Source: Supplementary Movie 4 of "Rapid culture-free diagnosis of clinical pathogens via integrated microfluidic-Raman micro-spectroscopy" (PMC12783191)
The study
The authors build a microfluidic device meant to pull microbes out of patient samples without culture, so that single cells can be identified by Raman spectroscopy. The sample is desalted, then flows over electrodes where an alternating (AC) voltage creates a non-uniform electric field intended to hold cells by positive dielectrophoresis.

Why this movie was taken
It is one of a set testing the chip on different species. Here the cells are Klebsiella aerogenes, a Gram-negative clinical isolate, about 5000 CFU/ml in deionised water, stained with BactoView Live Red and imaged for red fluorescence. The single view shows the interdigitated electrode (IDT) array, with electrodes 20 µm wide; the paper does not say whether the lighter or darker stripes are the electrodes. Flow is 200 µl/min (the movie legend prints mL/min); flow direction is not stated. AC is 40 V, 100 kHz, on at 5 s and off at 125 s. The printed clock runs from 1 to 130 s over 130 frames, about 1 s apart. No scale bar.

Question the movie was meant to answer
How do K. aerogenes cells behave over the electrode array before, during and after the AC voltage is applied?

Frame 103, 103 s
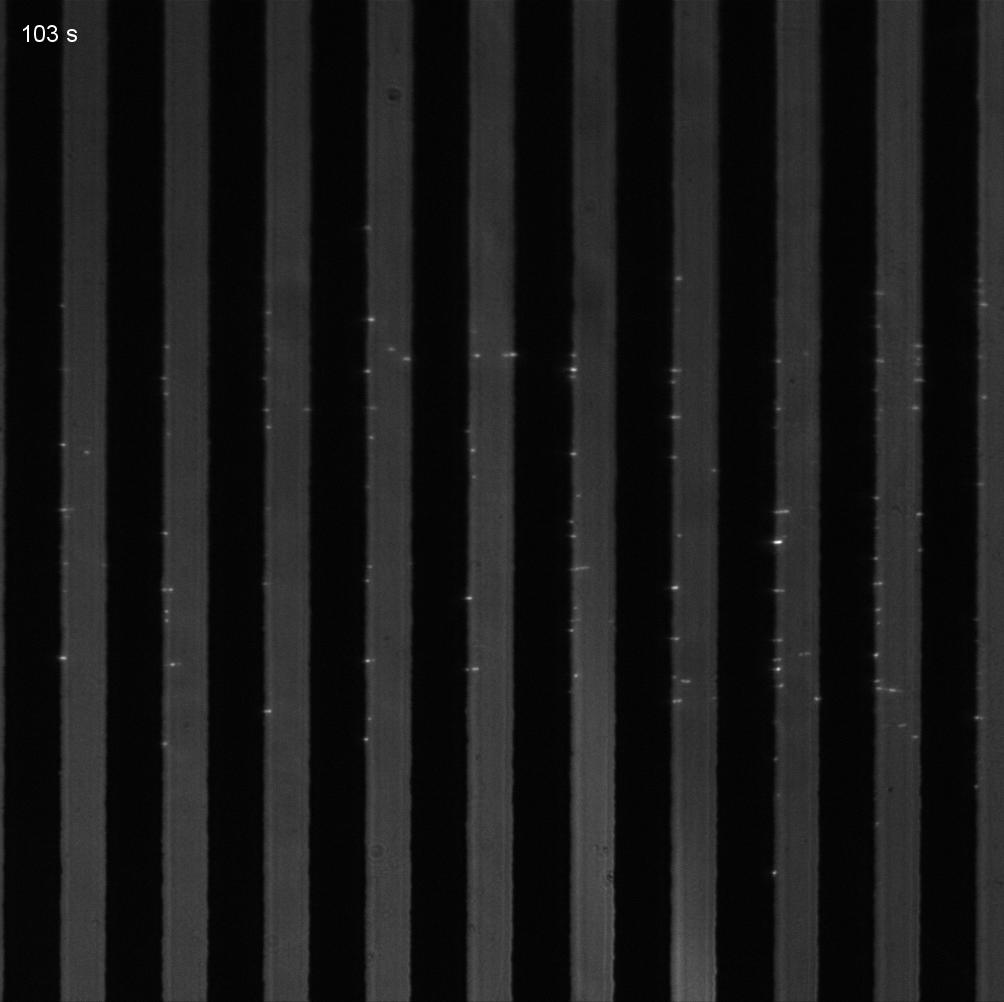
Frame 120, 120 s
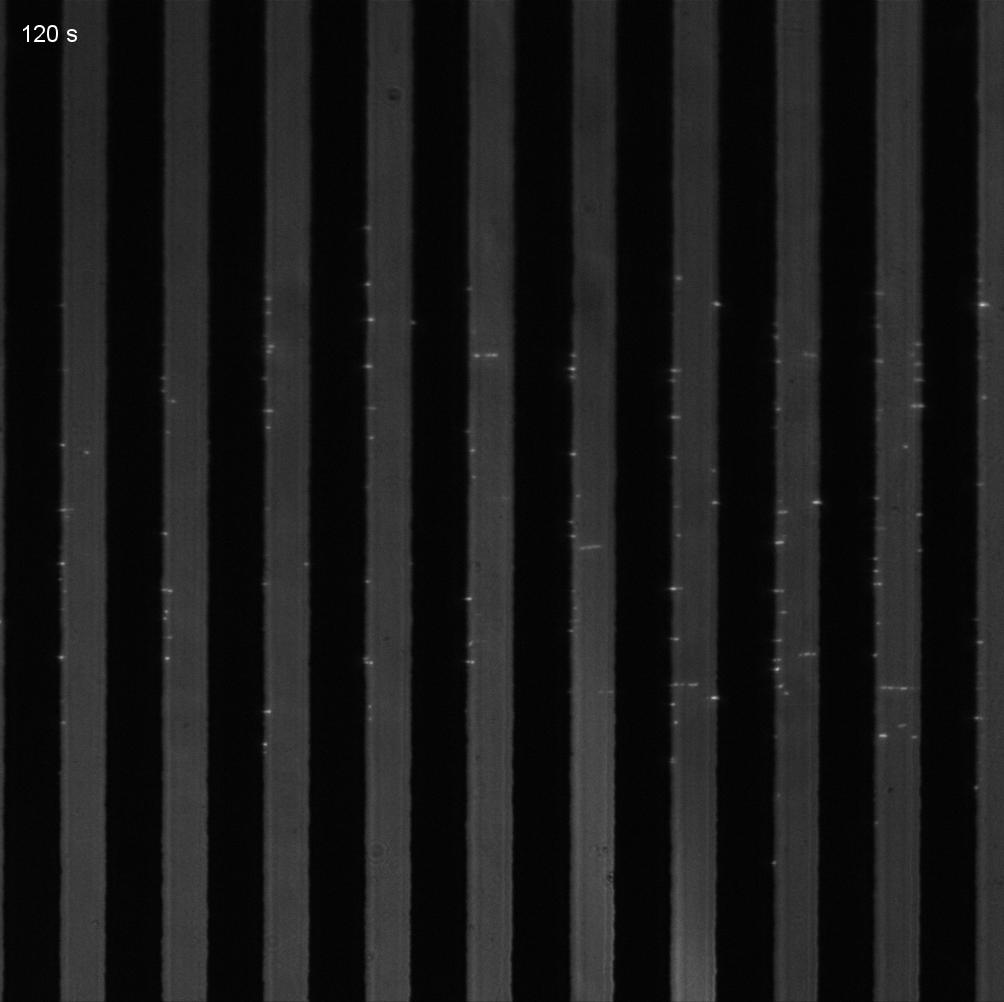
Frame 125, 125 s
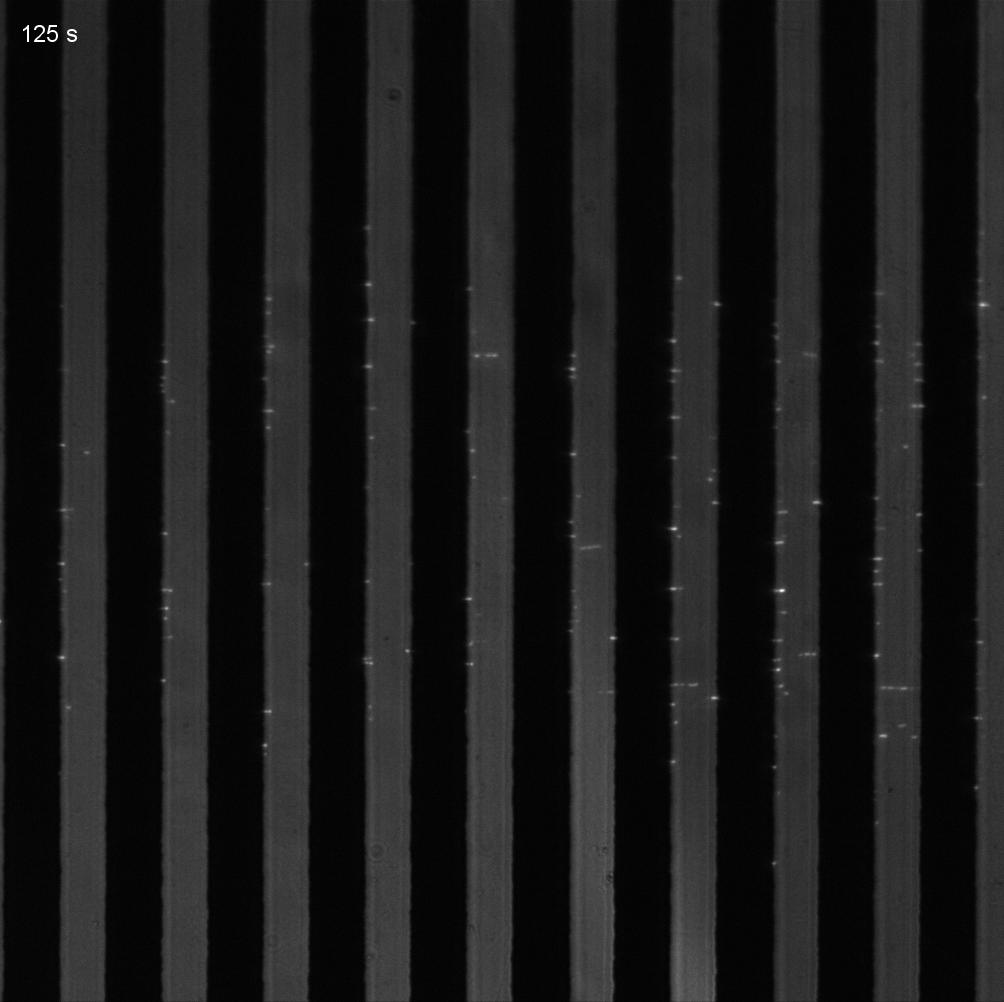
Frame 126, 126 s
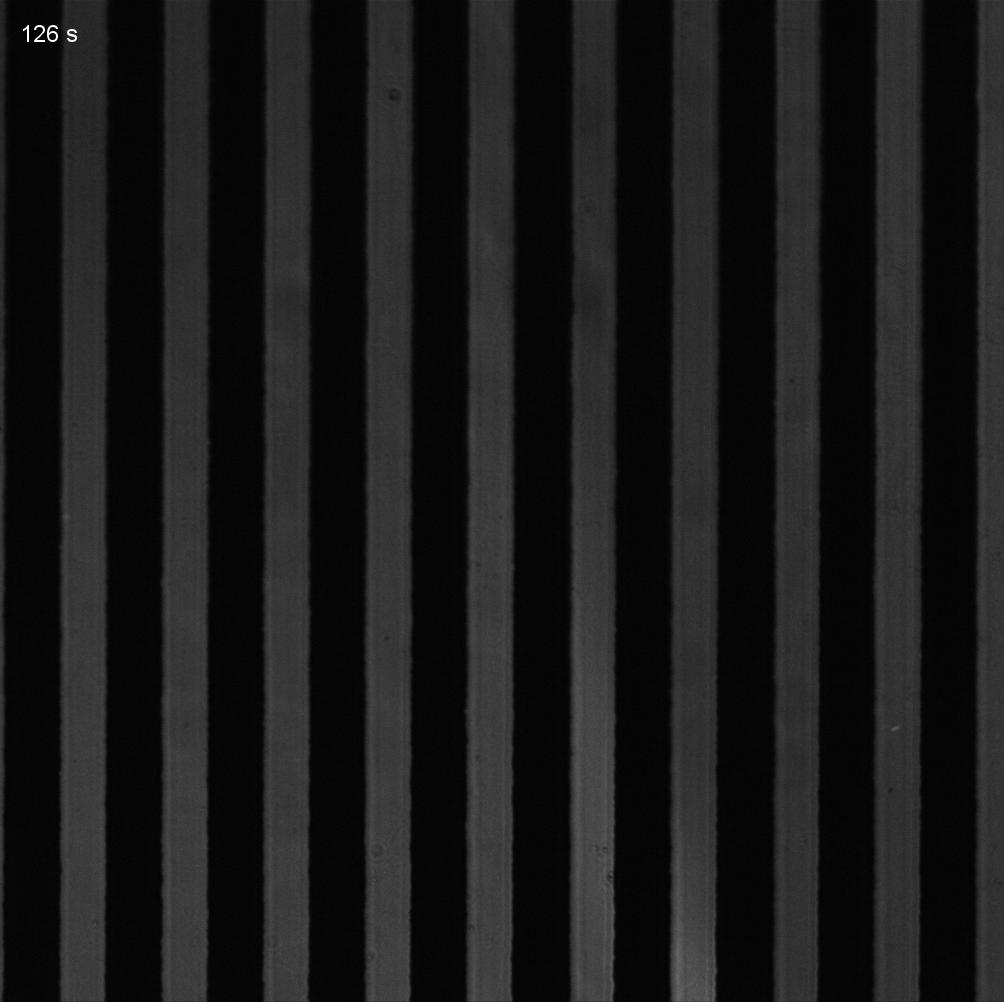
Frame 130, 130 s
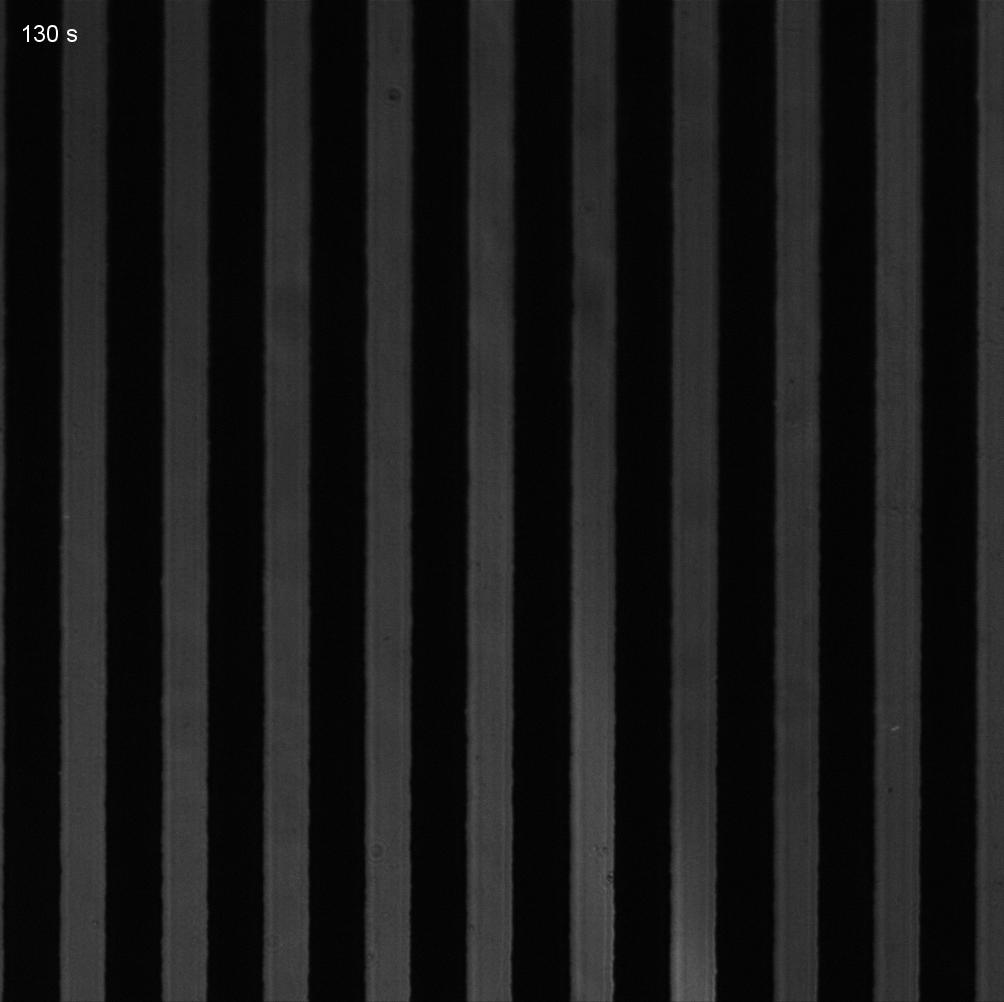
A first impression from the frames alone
Array-wide rearrangement burst with the voltage nominally on, the largest of a recurring series. Seen: about eighteen bodies vanish and about as many appear elsewhere within 1 s. The usual loss is one to three per second. The stripes do not shift and the total barely changes. Smaller synchronous releases occur near 18-19, 61, 73-74 and 83-84 s on separate stripes. Established: independent escapes of cells from separate traps should not cluster this tightly in time. Inference: the array shares a brief disturbance, such as a pump step, bubble, pressure pulse or voltage dropout. Most cells survive it by recapture. It acts as an unplanned test of holding strength and sorts weakly held cells from strongly held ones. The background describes steady flow and a constant AC voltage, so it does not predict these bursts.

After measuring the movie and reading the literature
Trapped bacteria slip together in sudden brief bursts
While the trapping voltage was nominally on, 17 of 155 captured bacteria across the view vanished from their places within one second and 20 appeared at other places; similar bursts occur in three of five other movies, and their cause (a flow surge or a voltage dip) is untested.

The cause of these bursts is untested: there is no pressure or voltage record, and a search for a pump rhythm found none. What is seen is the burst itself.

Bacteria held on this array mostly stay put; outside bursts, under 1% are lost in any second. Between frames 108 and 109, 17 of 155 vanish and 20 appear elsewhere. This holds at three detection thresholds (Bonferroni p about 1e-11), in all ten columns. The picture does not jump, blur or repeat, and slow drift runs unbroken. The reader's main observation is right. Of the five listed events, 108 and 60 are secure, 18 and 73 weaker, and 83 does not stand for losses. Only five of the 48 burst losses can be traced as a short hop, so "most cells survive by recapture" is not shown; many landings may be new arrivals.

The same kind of event occurs in three of five other movies: K. pneumoniae (89 of 226 and 33 of 257 lost), E. faecalis (15 of 60) and E. faecium (up to 28 of 157). K. oxytoca and E. coli show none, although their shutoff is detected. Times differ between runs, which suits irregular equipment behaviour (inference).

In this movie, right-border bodies were lost at 21 of 50 against 24 of 405 on the left, and hops go left five to none. Fig S5b implies right-to-left flow if the movies share its orientation. That suits cells pushed off a downstream electrode edge. Other movies count against a general rule: E. faecalis and E. faecium show no preference and K. pneumoniae reverses it in one of two steps. Brightness does not predict loss.

An irregular flow surge is my best guess, since the sample is driven by a stepper-powered MasterFlex head and stepper-driven flow is known to fluctuate (PMC7231304). Against it, capture is reported good at twice this flow. A short or partial voltage dip stays open; a full dropout is unlikely, since shutoff removes about 93%. Row clustering in three of six E. faecium steps suggests some knock-on there.

The paper says all cells entering the view were captured and progressively accumulated, and Fig S4 samples every 30 s, so bursts do not appear. Figs 2 and S2 were not opened. The searches found no matching report. The physics, drag against holding force (PMC10809225), is ordinary, so this is mainly a caveat for anyone counting trapped cells.

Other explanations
1. Voltage dropout or dip (about 28%). For: array-wide; would free upstream cells too; a relay switches the amplifier circuit. Against: real shutoff removes about 93%. At about 110 mm/s mean speed (200 uL/min, 1 mm x 30 um) a full dropout beyond some milliseconds should clear the view (inference), so it must be very short or partial. Not excluded.

2. Arriving clumps, debris or row-wise knock-on (about 12%). Against: no row clustering of losses at 18, 60, 73, 83, in K. pneumoniae (p=0.87, 0.51) or E. faecalis (0.87). For: weak excess at 108 (5 near pairs vs 2.5, p=0.07); E. faecium clusters in 3 of 6 steps (47, 73, 113: p=0.006, 0.001, 0.015), and step 47 there has 13 losses but only 2 gains.

3. Dropped frames (about 3%). Against: continuous drift, printed clock, and 12 or more seconds of normal loss needed.

4. Chance (<1%). 5. Stage motion or refocus (<1%).

6. Sorting by brightness: not seen at 108 (lost median 25.1, kept 23.5, p=0.31). The reader's "sorts weakly from strongly held cells" is therefore supported only as border selectivity in this movie.

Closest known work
Nearest opened: PMC12783191 (source): same device; mean capture efficiency falls with flow at 20 V (Fig 3d). Differs: end-point averages. Left as new: the timing, synchronised losses with landings in 4 of 6 movies measured.
PMC7231304 (opened, passages): stepper vibration makes syringe-pump flow unstable. Same: stepper-driven irregularity. Differs: different pump type, no trapped cells.
PMC10809225 (opened, passages): trapping needs dielectrophoretic force to equal or exceed drag. Differs: paper device, no bursts.
PMC8470376 (abstract only): ordinary peristaltic pumps cannot give pulsation-free flow. Differs: spiral separator.
PMC7143322 (abstract only): deliberate release by negative dielectrophoresis plus flow. Differs: intended.
Six searches found no report of synchronous bursts in a bacterial trap; the search covers titles and abstracts only.

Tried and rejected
A looser loss rule split one burst over steps 107 and 108; a stricter rule removed this. Pump rhythm in landings: not found. Brightness of lost against kept: no difference. Border selectivity as a general rule: rejected by E. faecalis, E. faecium and K. pneumoniae step 107. Same-row hop matching in K. pneumoniae was too crowded to beat its null. The 83-84 s event is not significant for losses.

